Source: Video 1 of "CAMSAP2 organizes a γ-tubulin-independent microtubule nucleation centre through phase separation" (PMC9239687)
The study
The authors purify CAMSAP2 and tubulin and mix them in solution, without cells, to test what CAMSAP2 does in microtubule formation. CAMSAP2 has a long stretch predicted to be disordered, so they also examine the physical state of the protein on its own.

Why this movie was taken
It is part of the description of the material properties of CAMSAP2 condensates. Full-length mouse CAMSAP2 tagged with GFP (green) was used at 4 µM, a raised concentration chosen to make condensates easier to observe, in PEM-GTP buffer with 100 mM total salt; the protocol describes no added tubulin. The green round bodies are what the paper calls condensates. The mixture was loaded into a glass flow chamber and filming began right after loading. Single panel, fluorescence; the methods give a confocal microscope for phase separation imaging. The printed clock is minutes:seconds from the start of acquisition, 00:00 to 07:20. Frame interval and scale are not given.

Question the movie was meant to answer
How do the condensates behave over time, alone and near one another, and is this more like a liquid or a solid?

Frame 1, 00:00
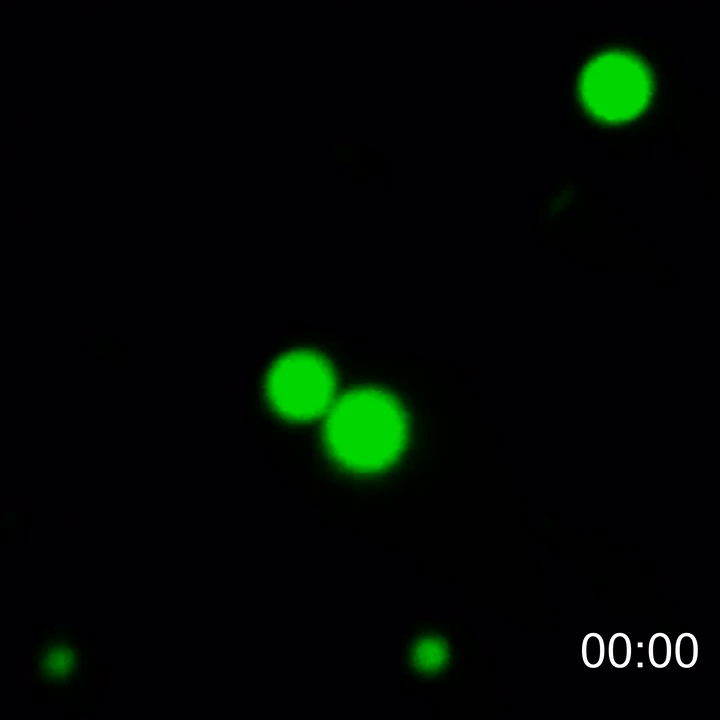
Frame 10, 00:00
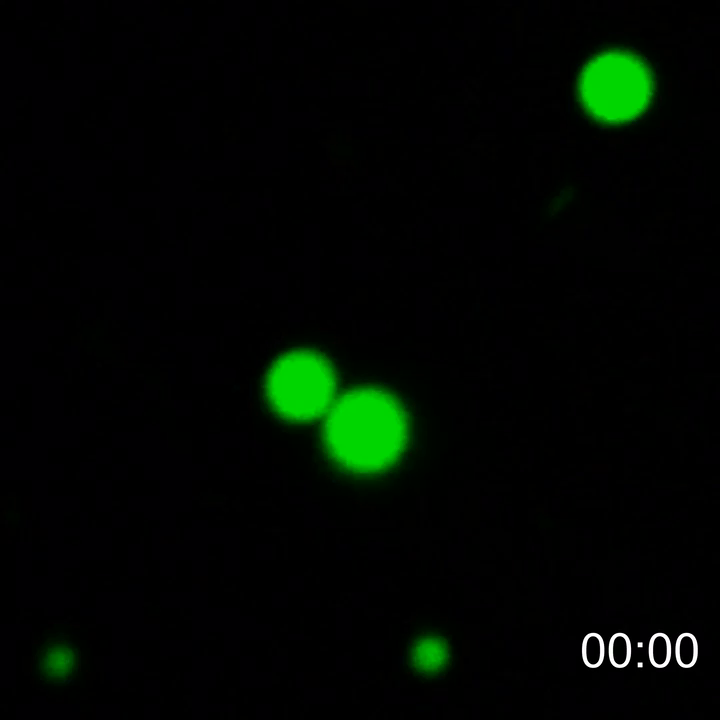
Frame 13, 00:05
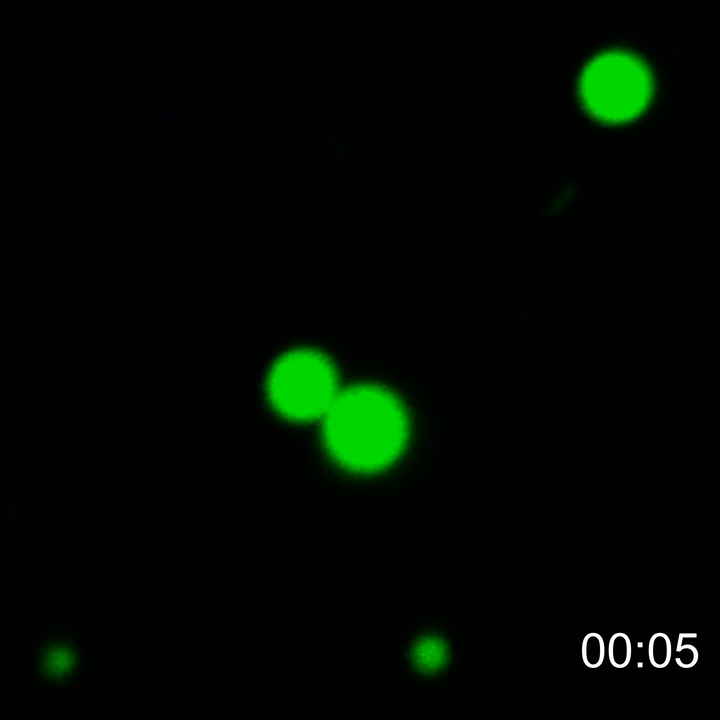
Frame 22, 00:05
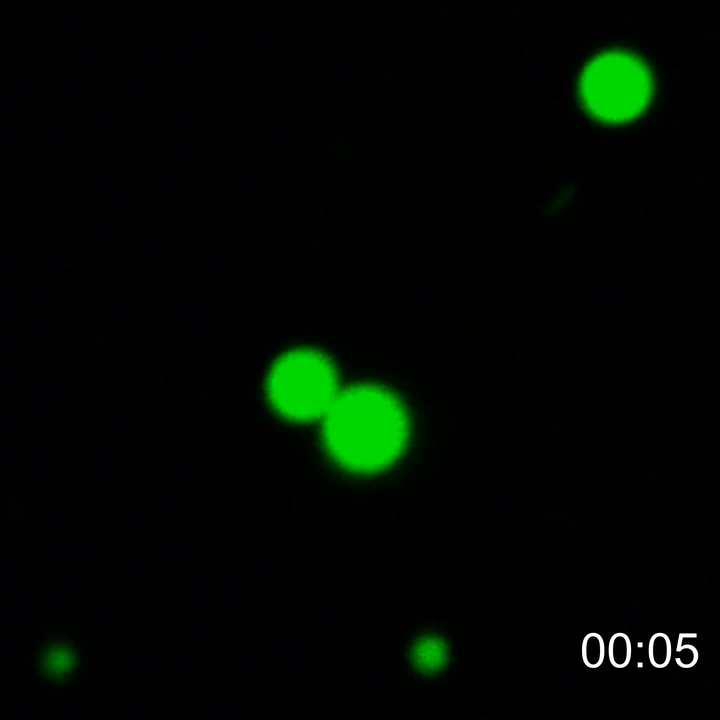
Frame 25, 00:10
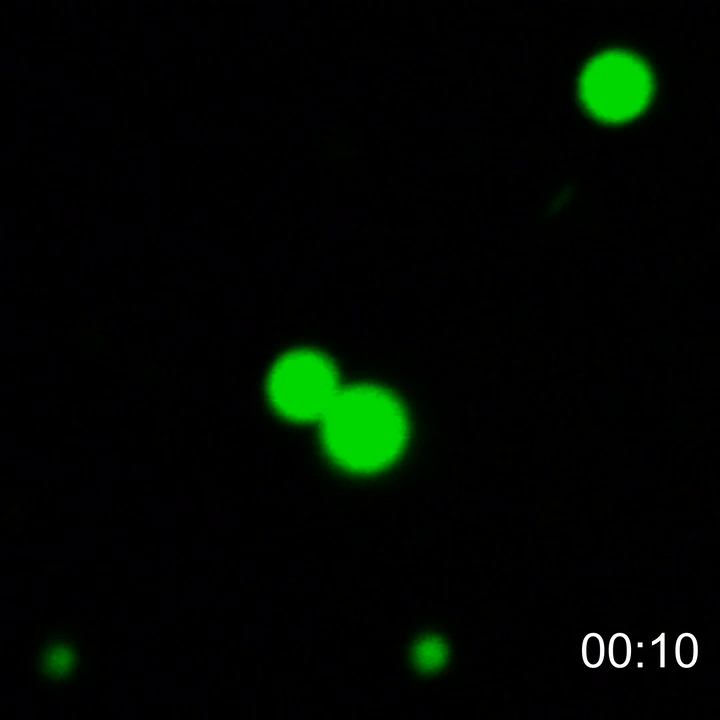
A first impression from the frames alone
The merged body covers far more area than two fusing spheres should, and simple equilibrium wetting does not explain it. Frames: the final outline covers about 35% more area than the two starting outlines together (earlier estimate; my reading of the contact sheets agrees roughly), while the isolated condensate gained at most about 14%. Known geometry: two spheres of these sizes fusing at fixed volume should lose about 20% of summed area. Spherical caps that keep one contact angle should lose the same fraction, because footprint scales as volume to the two-thirds. So already wetted caps that merge without a change of contact angle do not account for the gain. If the bodies stayed spherical, the numbers imply about 1.8 times the expected volume even after allowing for the isolated condensate's widening. Inference: fusion may have triggered new spreading (a falling contact angle), the freshly loaded bodies may not yet have wetted the glass, or CAMSAP2 may have been added from below or above the optical section, even from an unseen third condensate. The centre spacing at 00:00 is close to the sum of the two apparent radii, which argues against sections far from the equators. Clipping and focus drift still limit certainty.

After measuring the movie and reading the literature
Merging protein droplets probably flatten onto glass
In the one merger filmed, two protein droplets end up covering more area than two fusing balls should, and the likeliest reason is that the same amount of protein sagged onto the glass, although droplet height was never measured.

No z-stack of this fusion exists, so droplet height and volume are unmeasured and any cause is inferred. What is seen, in one of one fusion, is clear: the merged CAMSAP2 body covers 1.35 times the summed area of the starting discs at half of the clipped intensity, where two equal-volume balls would lose about 20%. Both final axes, 137 and 118 px, exceed the roughly 98 px of the equal-volume sphere.

The size of the excess is not robust. The movie is clipped, and the implied extra volume at the end runs from 1.17 to nearly 6 with threshold. On the outermost contour the merged body grows no faster than the isolated one.

I compared physical pictures by fitting blurred, clipped optical sections. Nearly round droplets that flatten on glass to one common angle near 75-81 degrees, with no protein added, fit to 0.84 px midway and 0.92 px at the end. Volume-conserving spheres with focus drift give 1.41 and 2.49. Added volume fits equally well midway (0.80) and worse at the end (1.15). Caps of a fixed angle fit poorly at every angle range tried.

I then tested the models on the two small spots, which were not used in fitting. Spreading predicts final brightness 43 and 26; the movie shows 51 and 47. Added volume predicts 199 and 182, and spheres with focus drift predict none. Spreading is therefore the nearest of the three, but it under-predicts one spot, and flattening of the merged body alone predicts them about as well (48 and 23). That rival fits the final outlines worse (1.35), yet it is not cleanly excluded.

The first reader was right that a constant contact angle does not suffice, and listed a falling angle as an option. The supporting argument was incomplete: a slice at fixed height is not a footprint, and cuts a small cap near its top and a tall one lower down. An isolated droplet can spread and barely widen in such a slice.

One isolated condensate in the unsaturated FRAP movie also widens, by up to about 27%, though this partly reverses and focus may contribute. The methods describe plain slide and cover glass with no coating mentioned. Another protein's droplets are known to keep spreading on bare glass.

The paper shows this fusion in Fig 3E without measuring area; its source data hold only FRAP values. This is most likely ordinary wetting in one event, and a caution against reading viscosity straight from the rounding. Unsaturated z-stacks on passivated glass would decide.

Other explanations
(1) Added protein from solution or an unseen condensate: fits frame 541 as well (factor 2.0, rms 0.80), frame 1063 worse (factor 2.5, 1.15); fails the held-out spots in 2 of 2 (199 and 182 predicted, 51 and 47 seen). No step of the needed size. About 7%; slow uptake together with spreading is untested.
(2) Spreading set off by fusion, merged body only: 0.81 at frame 541, 1.35 at frame 1063; spots predicted 48 and 23. Not cleanly excluded. About 12%.
(3) Focus drift and clipping with spheres: 1.41 and 2.49, spots predicted to vanish, which they do not. With fourfold saturation allowed, 0.95 at frame 541 but 1.76 at frame 1063. About 8% alone; likely a contributor.
(4) Fixed contact angle throughout: rms 1.61-3.25 (frame 541) and 2.68-4.23 (frame 1063) for angles 40-155 degrees. Rejected in this model, so the first reader's conclusion stands, although the footprint argument used for it does not apply to a section at fixed height.
(5) Complete pinning: the long axis shrinks 171 to 137 px; rejected.

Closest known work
Nearest: PMC10586374 (opened): Laf1-AK-Laf1 droplets partially wet bare glass (30 +/- 10 degrees at about 10 min) and the angle goes on falling to complete wetting. Same: progressive spreading of protein droplets on bare glass. Differs: other protein, contact angles from 3D imaging, no area account of a fusion. Left as new: only that CAMSAP2 probably does the same, in one event.
PMC11145189 (opened): poorly passivated glass lets condensates spread.
PMC11919390 (opened): confocal blur distorts small condensates.
PMC8514506 (opened): viscoelastic fusion dynamics.
PMC11788481 (not opened, abstract): simulated arrest of fusion.
No other CAMSAP condensate paper surfaced in two searches.

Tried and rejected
A fixed 1.8-fold volume: runs from 1.17 to about 6 with threshold. Sudden arrival of a third condensate: no step of the needed size. Bleaching alone as the cause of fading spots: the faint rod does not fade with them. Complete pinning. Conserved spheres with focus drift. Fixed-angle caps. Video 3 as a control: fixed condensates with tubulin.

